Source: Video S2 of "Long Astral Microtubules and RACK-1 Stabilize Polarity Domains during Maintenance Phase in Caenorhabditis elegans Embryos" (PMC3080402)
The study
The authors film one-cell Caenorhabditis elegans embryos to study how cortical polarity is set up and then kept through the first cell division. They use RNAi feeding to deplete chosen proteins, including the scaffolding protein RACK-1, and ask whether astral microtubules have a part in this.

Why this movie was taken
It shows an embryo from a rack-1(RNAi) worm and is the partner of a movie of an untreated control. The embryo expresses PAR-6-GFP (shown in grey, brighter means more signal); PAR-6 belongs to the anterior PAR complex. Live spinning-disk confocal imaging, 63x objective. Each frame is a maximum projection of 4 slices at the cortex, 0.5 µm apart, so it shows the embryo surface rather than its middle. Single panel; anterior is to the left, posterior to the right. Frames were taken 20 s apart and play at 7 frames per second. No clock or scale bar is seen in the two frames checked.

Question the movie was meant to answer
Where is PAR-6-GFP on the cortex over time when RACK-1 is depleted, and does its distribution change?

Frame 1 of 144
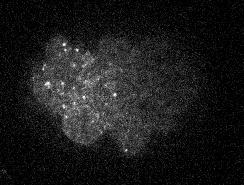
The one-cell *C. elegans* embryo is already polarising: its actomyosin cortex is contracting and PAR-6 is concentrated over the anterior. Normally, the sperm-derived centrosome marks the posterior, local contractility drops there, and cortical flow toward the anterior carries PAR-6, PAR-3 and the kinase PKC-3 with it. PAR-2 and PAR-1 then occupy the cleared posterior, and mutual exclusion, with CDC-42 and remodelled myosin, holds the boundary through mitosis so that the first division is asymmetric. RACK-1 is a scaffold that in earlier work supports dynactin at the centrosome and normal astral microtubules and spindle position. Its depletion therefore tests whether this machinery also helps set up or hold the PAR domains.

Here the surface is thrown into rounded lobes separated by deep clefts in the anterior half and near mid-embryo, as expected of ruffling around pseudocleavage. PAR-6-GFP forms a faint cortical haze with brighter puncta, probably membrane-associated clusters, nearly all anterior, while the posterior is dim and almost without puncta. Part of that dimness could come from posterior cortex lying outside the thin imaged slab. Symmetry breaking has evidently begun despite the RNAi; whether the anterior domain finishes forming, and then stays put, is still open.

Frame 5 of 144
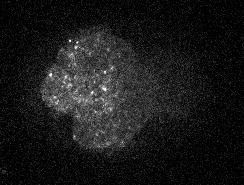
The cortex is still contracting strongly, and the anterior PAR-6 domain becomes more distinct. Over about 80 s the cleft near mid-embryo smooths out and its two flanking lobes merge. Meanwhile, new indentations deepen around the anterior tip and pinch it into a separate lobe. Membrane that folds and relaxes this quickly suggests RhoA-driven actomyosin contraction continuing in the anterior, so RACK-1 depletion has not abolished contractility.

PAR-6-GFP haze and puncta remain anterior, while the posterior fades until the domain ends rather abruptly near mid-embryo. One bright punctum near that edge, probably the same cluster throughout, shifts a few micrometres anteriorly, mostly in the first 40 s. Others move in mixed directions as the lobes deform. This would fit flow carrying PAR-6 forward, but one cluster cannot separate flow from local folding. The posterior fading could be PAR-6 clearance or the posterior surface dropping out of the imaged slab.

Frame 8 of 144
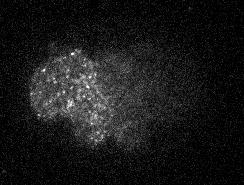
The anterior cortex is now visibly flowing forward and compacting, carrying PAR-6 with it. The bright cluster near the domain edge moves anteriorly by about 5 µm in 60 s (assuming a 50 µm embryo), mostly in the first 40 s, and a neighbouring cluster moves almost as far. A cluster near the anterior tip moves only about half that, so the domain shortens as well as shifts. This coherent motion favours actomyosin flow over the purely local folding I left open earlier, and the speed fits flows reported in wild type.

Over the last 20 s, the tip lobe fuses with the lobe beside it, while indentations on both flanks now meet the domain's rear edge, probably the start of the pseudocleavage furrow. Behind this edge the surface keeps a weak haze but almost no puncta. Dimness there is thus less likely to be only a focus effect, although cytoplasmic PAR-6 could supply the haze. With RACK-1 depleted, establishment appears to be proceeding.

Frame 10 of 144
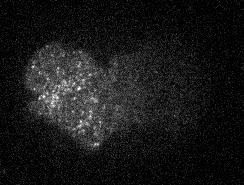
The cortex keeps flowing anteriorly, but slows late in the interval. The bright cluster near the rear edge moves about 2.5 µm in 40 s, mostly in the first 20 s, while one near the anterior tip moves about 3 µm throughout. The domain is therefore no longer clearly shortening: its surface moves forward more as a unit, with some clusters also drifting toward the flank.

Contraction is redistributing at the same time. The deep cleft on one anterior flank fills out, while a small new one appears beside the tip and PAR-6 puncta crowd next to it. Local contraction could gather these clusters, although folded membrane would also add signal in the projection.

At the domain's rear, one flank indents sharply while the opposite lobe disappears, so the possible pseudocleavage furrow is now lopsided. PAR-6 still ends near this notch, with only faint haze and occasional weak spots behind, so the asymmetry survives the reshaping despite RACK-1 depletion.

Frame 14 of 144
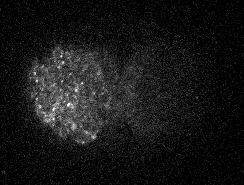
The anterior cortex is still carrying PAR-6 forward at first, but its movement then turns mostly sideways. The bright cluster travels about 2.5 µm anteriorly in the first 20 s and under 1 µm in the next 20 s. It then shifts roughly 3.5 µm toward one flank in a single step and nearly stops. The neighbouring flank group moves the same way but less far, and a pair of clusters nearer the domain's middle less still. This uneven shift fits local contraction and unfolding; rotational cortical flow, known in wild type, is possible but not shown here.

The anterior also rounds up as the tip cleft beside the PAR-6 crowd fills out and the crowd loosens, so folding probably supplied part of its signal. A fresh notch opens on the tip's other side, so contraction persists. The deep one-sided furrow gives way to shallower indentations on both flanks, making the lopsidedness transient. PAR-6 still ends just anterior to this waist, with no visible spread posteriorly despite RACK-1 depletion.

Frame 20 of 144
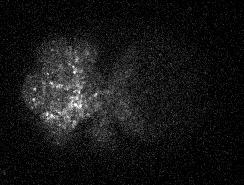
The anterior cortex has switched from steady forward flow to local contraction, gathering PAR-6 into a tighter cap. Clusters first line up obliquely on one flank as paired clefts cut into the domain. Those clefts then relax, and over the last 60 s a bright patch and rows of puncta form within the cap. Some rows line up with notches beside the tip lobe, so folded membrane probably adds to true clustering.

Forward flow has stalled: a punctum at the domain's rear stays level along the axis for 60 s, while the central patch slips about 2 µm back toward it in the last 20 s. That fits contraction drawing cortex together from both sides.

Indentations from both flanks now deepen and converge near mid-embryo, strengthening the case for pseudocleavage. A lobe bulging just behind one indentation carries haze but almost no puncta, so even posterior cortex that comes into the imaged slab appears poor in PAR-6. Despite RACK-1 depletion, the domain is compacting, with no sign of spread.

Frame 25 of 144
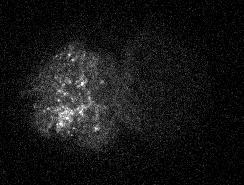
The anterior cortex is still being reshaped by local contraction, which gathers PAR-6 into a dense patch on one flank. The central patch slides about 3 µm anteriorly and a similar distance sideways, mostly in the first 60 s, merging with flank puncta, then stays roughly in place. Deep notches reopen around the anterior tip and fill within about 40 s, leaving a rounder cap. The patch outlasts them, so it is probably true clustering as well as folded membrane.

The whole domain is not streaming forward: a cluster near its rear mainly shifts toward the flank, ending slightly farther back. The cleft beside it fills as the lobe behind, which first rounded up sharply, merges with the cap and leaves shallower indentations farther back. The earlier note treated that lobe as posterior cortex, but it now looks like boundary cortex, so its scarcity of puncta is weaker evidence of clearance. Haze extends a little farther back with this merger, but puncta do not visibly invade the posterior despite RACK-1 depletion.

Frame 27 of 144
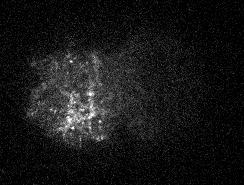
The anterior cortex is now shifting sideways and slightly backward, while local contraction draws PAR-6 clusters into rows across the embryo. The bright mid-domain cluster moves about 3 µm toward the patch-bearing flank and 2 µm posteriorly, faster in the first 20 s. Clusters near the opposite flank and at the domain's rear drift the same way, by roughly 1.5 and 2.5 µm. A shared direction across the domain points to rotation of the cortex more than to isolated folds, but rolling of the embryo or a change in contact with the imaging plane could look similar.

The dense flank patch opens into two rows of puncta, the rear one aligned near the domain edge. This could be clustering along contracting cortex or a shallow fold adding membrane to the projection. New irregular lobes at the anterior margin show that contractility persists.

Haze shows a little more on the posterior flank, but without puncta, so this is not evidence of PAR-6 spread. Despite RACK-1 depletion, the domain remains anterior even while its cortex slips backward.

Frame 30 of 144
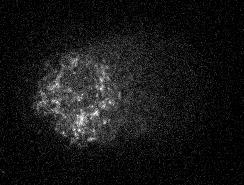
The contracting cortex has remodelled PAR-6 from one dense flank patch into a looser network across the anterior cap, with rows of clusters surrounding a puncta-poor centre. An oblique row brightens beside the anterior tip after 20 s as a notch pinches the nearby flank. It persists as this notch fills in the last 20 s, so folding alone is an unlikely explanation.

The sideways motion reverses. A distinct flank punctum moves about 2 µm outward in the first 20 s, then returns over the next 40 s, ending about 1 µm more posterior. The dense patch likewise swings out and back. This weakens the earlier case for sustained cortical rotation; local contraction and recoil, or rocking of the embryo, fit better.

In the last step the anterior margin and clusters shift posteriorly by roughly 1–2 µm together, while the mid-embryo flanks look smoother, perhaps as pseudocleavage relaxes. The haze beyond the domain still lacks bright puncta, so this is displacement of the cap, not clear PAR-6 spread.

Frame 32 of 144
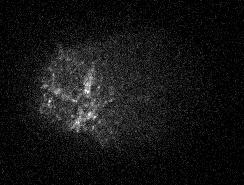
The anterior cortex contracts along the embryo axis again, condensing PAR-6 from a loose network into a few dense bands. The row at the rear of the cap tightens into a compact streak and moves anteriorly about 3 µm in 40 s (assuming a 50 µm embryo), at a roughly steady pace. The anterior margin meanwhile draws back by 1–2 µm, and the row beside the tip shifts inward to form a line across the cap. Convergence from both sides fits actomyosin contraction better than rocking of the whole embryo, and it shows that the recent backward slip was not sustained.

On the patch-bearing flank, the outermost puncta fade as a notch opens between the patch and a dim lobe behind it, so folding probably sharpens some bands. Clusters behind the streak dim without clearly moving, and the embryo is fainter overall, perhaps from a focus change. PAR-6 still shows no posterior spread despite RACK-1 depletion.

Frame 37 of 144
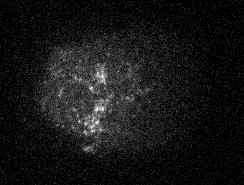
The anterior cortex first finishes contracting, then relaxes and carries PAR-6 posteriorly. The dense streak in the cap keeps moving anteriorly by about 2 µm over 60 s, then moves back by roughly 5 µm in the last 40 s. The flank patch follows less far, turning into a ragged band across the cap. The anterior margin does not move with them, so the cortex in front of the band widens. That fits stretching or unfolding as tension falls better than a shift of the whole embryo.

The anterior also becomes rounder and its clefts fill in, possibly because pseudocleavage is ending. PAR-6 clusters near the anterior margin dim, while a small cluster appears at the flank beyond the patch, perhaps on cortex newly in the imaged slab.

A sparse oblique row of puncta now extends behind mid-embryo, the first clear PAR-6 puncta this far back. This could be PAR-6 carried by relaxing cortex, or clusters newly in focus. Its brief appearance does not yet show that RACK-1 depletion has weakened the boundary.

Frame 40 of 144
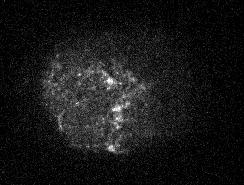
The anterior cortex keeps relaxing toward the posterior as its PAR-6 bands condense near mid-embryo. The central dense cluster moves back about 5–6 µm in 60 s, in two steps with a pause between. The flank cluster travels farther, roughly 7–8 µm, and the cluster toward the opposite flank only about 3 µm. This unequal motion argues against a simple shift of the whole embryo; uneven stretching, or contraction farther back pulling the bands, would explain it.

In front of the bands, the anterior flank swells into a rounded, puncta-poor lobe whose margin carries a thin line of PAR-6, probably membrane seen edge-on. The broad flank patch meanwhile narrows to a compact row, so clustering or folding continues as neighbouring cortex expands.

The oblique row behind mid-embryo persists and joins the cap's haze, so it was not just a fleeting focus change. Its far end does not advance, however: the main bands have moved toward it. PAR-6 has shifted backward, but the far posterior still lacks puncta.

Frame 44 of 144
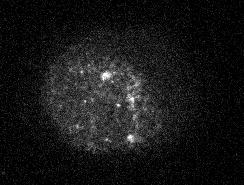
The anterior cortex is relaxing into a smoother surface, while PAR-6 gathers along a line just behind mid-embryo. The notches and the thin line of PAR-6 on the anterior lobe disappear within about 40 s, and the cap rounds out, consistent with that line having been edge-on membrane. In other wild-type work, the cortex smooths like this as pseudocleavage regresses; no nucleus or spindle is visible here to stage it.

The posterior drift continues, but unequally. The far flank cluster moves back about 6 µm over 80 s, the central band roughly 4 µm, and the opposite dense cluster hardly at all, tightening into a rounder focus. In the last 40 s, several clusters also shift 1–3 µm toward the same flank. Uneven stretching plus cortical rotation could explain this, but rolling of the embryo is not excluded.

The main band has now nearly caught up with the oblique row, whose leading end still has not advanced. Haze and clusters together, the PAR-6 edge now lies about 70% of the way along the visible embryo, compared with about 55% before the backward drift began. The domain has therefore enlarged posteriorly, although the far posterior still lacks bright puncta. In the untreated partner embryo this edge stays at about 55–60% through the rest of ruffling and up to furrowing. RACK-1 depletion may thus be loosening the boundary, but one embryo of each kind cannot prove it.

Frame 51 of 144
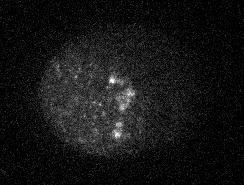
The anterior cortex stops drifting backward and, after a pause, contracts and flows forward again, drawing PAR-6 into a compact arc. The dense clusters barely move for the first 60 s. The flank cluster then moves anteriorly by about 4–5 µm over 80 s (assuming a 50 µm embryo), speeding up, and a punctum inside the cap moves much the same way. The opposite cluster instead slips back slightly in the last step, and the two bright ends of the arc draw roughly 2–3 µm closer together. The front margin hardly moves, so a shift of the whole embryo does not explain this; uneven actomyosin contraction fits better.

The haze and faint spots behind the band fade as it moves, and the oblique row is gone, leaving a clearer edge about two thirds of the way along the visible embryo. Some may have left the imaged slab, but the earlier backward shift now looks temporary rather than progressive PAR-6 spread. Since clefts do not return on the smooth surface, this is probably not simply renewed ruffling; its mitotic stage remains unknown. RACK-1 depletion still permits strong cortical contraction and an anterior PAR-6 domain.

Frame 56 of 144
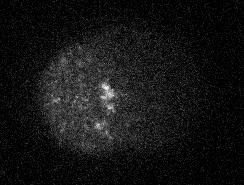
The anterior cortex keeps flowing forward and now also contracts around the embryo's girth, packing the PAR-6 arc into a shorter, more anterior bar. The flank cluster moves about 5–6 µm anteriorly over 100 s (assuming a 50 µm embryo) at a fairly steady pace. The opposite end holds level along the axis for about 60 s, then joins in, covering roughly 2 µm. The two ends draw about 4 µm closer, moving inward from opposite sides. That argues against rolling of the embryo or rotation of the cortex, and fits actomyosin contraction.

Clustering changes unevenly: the central patch merges with one end into a dense streak, while the flank cluster opens out and dims, perhaps by dispersing or leaving the imaged slab. The front margin stays put, so the cap truly shortens.

Posterior to the bar there is only weak haze. The bar itself now lies near mid-embryo, and the PAR-6 edge has retreated from about two thirds to about 60% of the visible embryo length, close to where the untreated partner embryo holds it. The earlier backward drift has therefore been largely reversed despite RACK-1 depletion. No furrow is visible to stage this contraction.

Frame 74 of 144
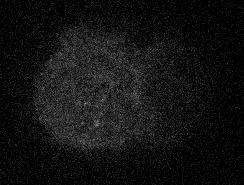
The embryo now enters cytokinesis, and the furrow that will separate a large anterior AB cell from a smaller posterior P1 cell is cutting in. Over about 4 min the cortex draws the flank cluster and the central PAR-6 streak together, from roughly 9 µm apart to about 5 µm (assuming a 50 µm embryo). In the next minute they merge while moving posteriorly by about 2 µm, as shallow indentations appear on both flanks. This late reversal fits cortical flow toward a contracting equator, where RhoA normally concentrates myosin.

The surface then turns about the long axis. The merged patch, still bright, sweeps about 10 µm sideways in 20 s; 20 s later it is a thin streak at the embryo's edge, and then it is out of view. PAR-6 is therefore carried round the side, not seen to disperse, and the few puncta left in view may reflect a different face of the cell. Rotational cortical flow is known just before the contractile ring forms, reaching about 23 µm per minute in compressed embryos and depending on astral microtubule signals (PMC6803361). The similar speed here suggests that such signals partly survive RACK-1 depletion, but turning of the whole embryo would look the same.

As it turns, the flank indentations deepen slightly posterior to mid-embryo. PAR-6 haze fills the presumptive AB up to the furrow, while P1 stays dimmer. Despite RACK-1 depletion, the asymmetry lasts into an unequal division.

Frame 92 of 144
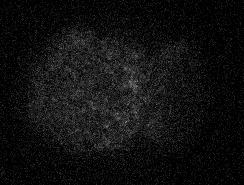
The embryo finishes pulling itself into two cells. The contractile ring bites in from both flanks within about 2 min, and the larger AB rounds up against P1. AB then bulges into the junction and the clefts end shallower, as expected when daughters relax and flatten together, although a surface view cannot confirm that the furrow has closed.

PAR-6 clusters, sparse at first, re-form in AB. A diffuse patch arises near the contact about 2 min in, persists, and shifts roughly 4–5 µm toward P1 over the next 4 min (assuming a 50 µm embryo). A small punctum deep within AB meanwhile barely moves between 1 and 3 min, so this is not a whole-cell shift. Local flow, new clustering or curved contact membrane could contribute. In wild-type zygotes, PAR-3 clustering returns as mitotic kinase activity falls, which may apply here.

P1 shows only weak haze, slightly clearer near the contact. Despite RACK-1 depletion, AB remains richer in PAR-6.

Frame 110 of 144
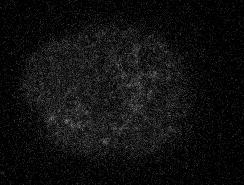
The two daughters have settled into one smooth oval, and PAR-6 is re-forming clusters over much of the surface. Both flank clefts fill within about 3 min. This fits AB and P1 flattening together inside the eggshell, although furrow regression cannot be excluded because no boundary is visible at this surface.

Patches near the contact sharpen in the first minute, which favours real clustering over edge-on membrane alone. One shifts about 5 µm sideways over 2 min, with a small anterior movement (assuming a 50 µm embryo). For the next 2 min this patch and a neighbour appear to drift posteriorly by roughly 3 µm. The rear patch then spreads out, while another group condenses on AB's anterior flank, so the cortex is not simply shifting as a whole.

Haze and weak puncta now reach farther back: the posterior surface rises from about half to nearly nine tenths of the anterior signal, mostly by brightening while the anterior holds steady. The AB–P1 difference is therefore much less clear. In wild-type P1, PAR-6 becomes anterior again, which could explain this; AB bulging over P1, or a change of focus, could too. It is not evidence of lost polarity under RACK-1 depletion.

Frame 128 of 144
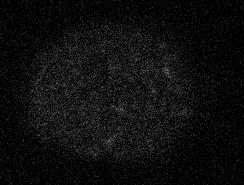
The cortex loses its dense PAR-6 clusters and becomes quieter. The patches near the presumed AB–P1 contact and the group on AB's anterior flank largely break up within the first minute, while the haze stays nearly as bright, so bleaching alone is an unlikely cause. Dispersal from the membrane or a small focus change could explain it. In wild type, PAR clusters thin as cells enter mitosis, but nothing here stages AB or P1.

Over the next 3 min, sparse puncta and a short oblique streak appear and change quickly. A faint central cluster and a flank group then hold roughly in place for the last 2 min, so strong directed flow is not evident. The clustering described earlier was therefore transient.

A punctum far back, near one flank, persists through the last minute, probably on P1. With no boundary visible and weak, nearly even haze, this surface no longer gives a reliable AB–P1 comparison, and so shows neither kept nor lost polarity under RACK-1 depletion.

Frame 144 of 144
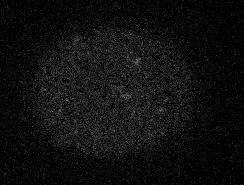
The posterior cortex now moves anteriorly, probably in P1, carrying sparse PAR-6 clusters toward mid-embryo. The flank punctum noted earlier first shifts about 3 µm outward in the first minute, then travels roughly 8 µm anteriorly at about 2 µm per minute. A second, fainter posterior punctum moves about 7 µm the same way. Over the same interval the central cluster stays level along the axis, drifting almost 4 µm sideways, so neither a shift of the whole embryo nor simple rolling explains this convergence.

In wild-type P1, anterior cortical flow helps PAR-6 become anterior again, so repolarisation fits. Flow during a later division is an alternative, since no cell boundary or mitotic stage is visible.

Elsewhere, the cluster on the opposite flank fades and weak spots appear on AB. The haze stays nearly even, so the movie ends with directed movement but no clear new PAR-6 boundary. The strongest evidence remains the one-cell stage, when the PAR-6 domain shifted yet stayed anterior under RACK-1 depletion.

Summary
Actomyosin flow sets up polarity by carrying PAR-6 to the anterior; mutual PAR antagonism, known from other work, then holds the boundary. Here, PAR-6 is already mostly anterior at 0 min on a ruffling cortex, and flow and contraction compact it into a dense cap by about 6 min, with its edge just short of the middle of the visible embryo. From roughly 11 to 14 min the anterior cortex smooths as its PAR-6 clusters drift posteriorly by several micrometres, and the edge moves back to about 70%. After a pause, clusters flow anteriorly again and pack into a bar by about 18 min, with the edge just under 60%. Near 24 min, the merged PAR-6 patch sweeps sideways round the embryo and out of view, as a furrow slightly posterior of mid-embryo separates a larger, PAR-6-richer AB from a dimmer P1. The daughters flatten together by 36 min while PAR-6 clusters re-form and then, by 42 min, largely disperse. By 48 min, sparse posterior clusters have moved anteriorly, probably as P1 repolarises. Times are calculated from frame numbers.

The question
Partly answered. PAR-6-GFP occupies the anterior cortex from the start and tightens into a cap by frame 20, so establishment proceeds in this embryo. The distribution then changes: the edge shifts from about 55% of the visible length (frame 34) to about 70–73% (frames 40–46), then returns to 55–60% (frames 56–67), before an unequal division (74). In the untreated partner embryo the edge settles at 55–60% and stays there through furrowing, with no such excursion; PAR-6 covering about 59% of the cortex is also reported for wild type at pronuclear meeting (PMC3335856). The domain is therefore retained but mobile, which fits weakened maintenance after RACK-1 depletion. Comparing one embryo with one control, without knockdown level, mitotic stage or visible microtubules, cannot attribute it firmly to RACK-1 or asters, and the PAR-2 domain shrinks for a time in both the control and rack-1(RNAi) PAR-2 movies. Late frames (110–144) do not resolve the AB–P1 pattern.

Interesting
1. The cortex reverses direction in the zygote, and clusters move by unequal distances (frames 32–56). Relaxing tension followed by renewed contraction could drag PAR-6 back and forth. I am fairly sure of the movement, and that this control lacks it; less so of its cause. Imaging PAR-6 with myosin (NMY-2) and a chromatin marker in several control and depleted embryos, plus laser cuts of the cortex, would test this.

2. PAR-6 coarsens into a few dense patches that stay bright until the furrow forms (frames 30–72), whereas control clusters thin out before furrowing. In wild type, PLK-1 disperses PAR-3 clusters on entry into maintenance, making PAR-3 insensitive to cytokinetic flow (PMC7859328), so incomplete dispersal could explain why the patch is still swept along here. Confidence is moderate. Imaging PAR-3 with a mitotic marker, with and without PLK-1 inhibition, would test it.

3. The surface turns about the long axis as the furrow starts (frames 70–73), carrying the patch about 10 µm in 20 s. Rotational cortical flow is likely, but whole-embryo turning would look alike. Filming myosin and spindle poles together in compressed and uncompressed embryos would separate them, and show whether RACK-1 depletion alters the turn.

4. Posterior clusters move 7–8 µm anteriorly at the end (128–144) while a central cluster does not follow. P1 repolarisation is plausible; confidence is low to moderate without a boundary. A membrane marker, NMY-2 and PAR-2 would distinguish it from division-associated flow.

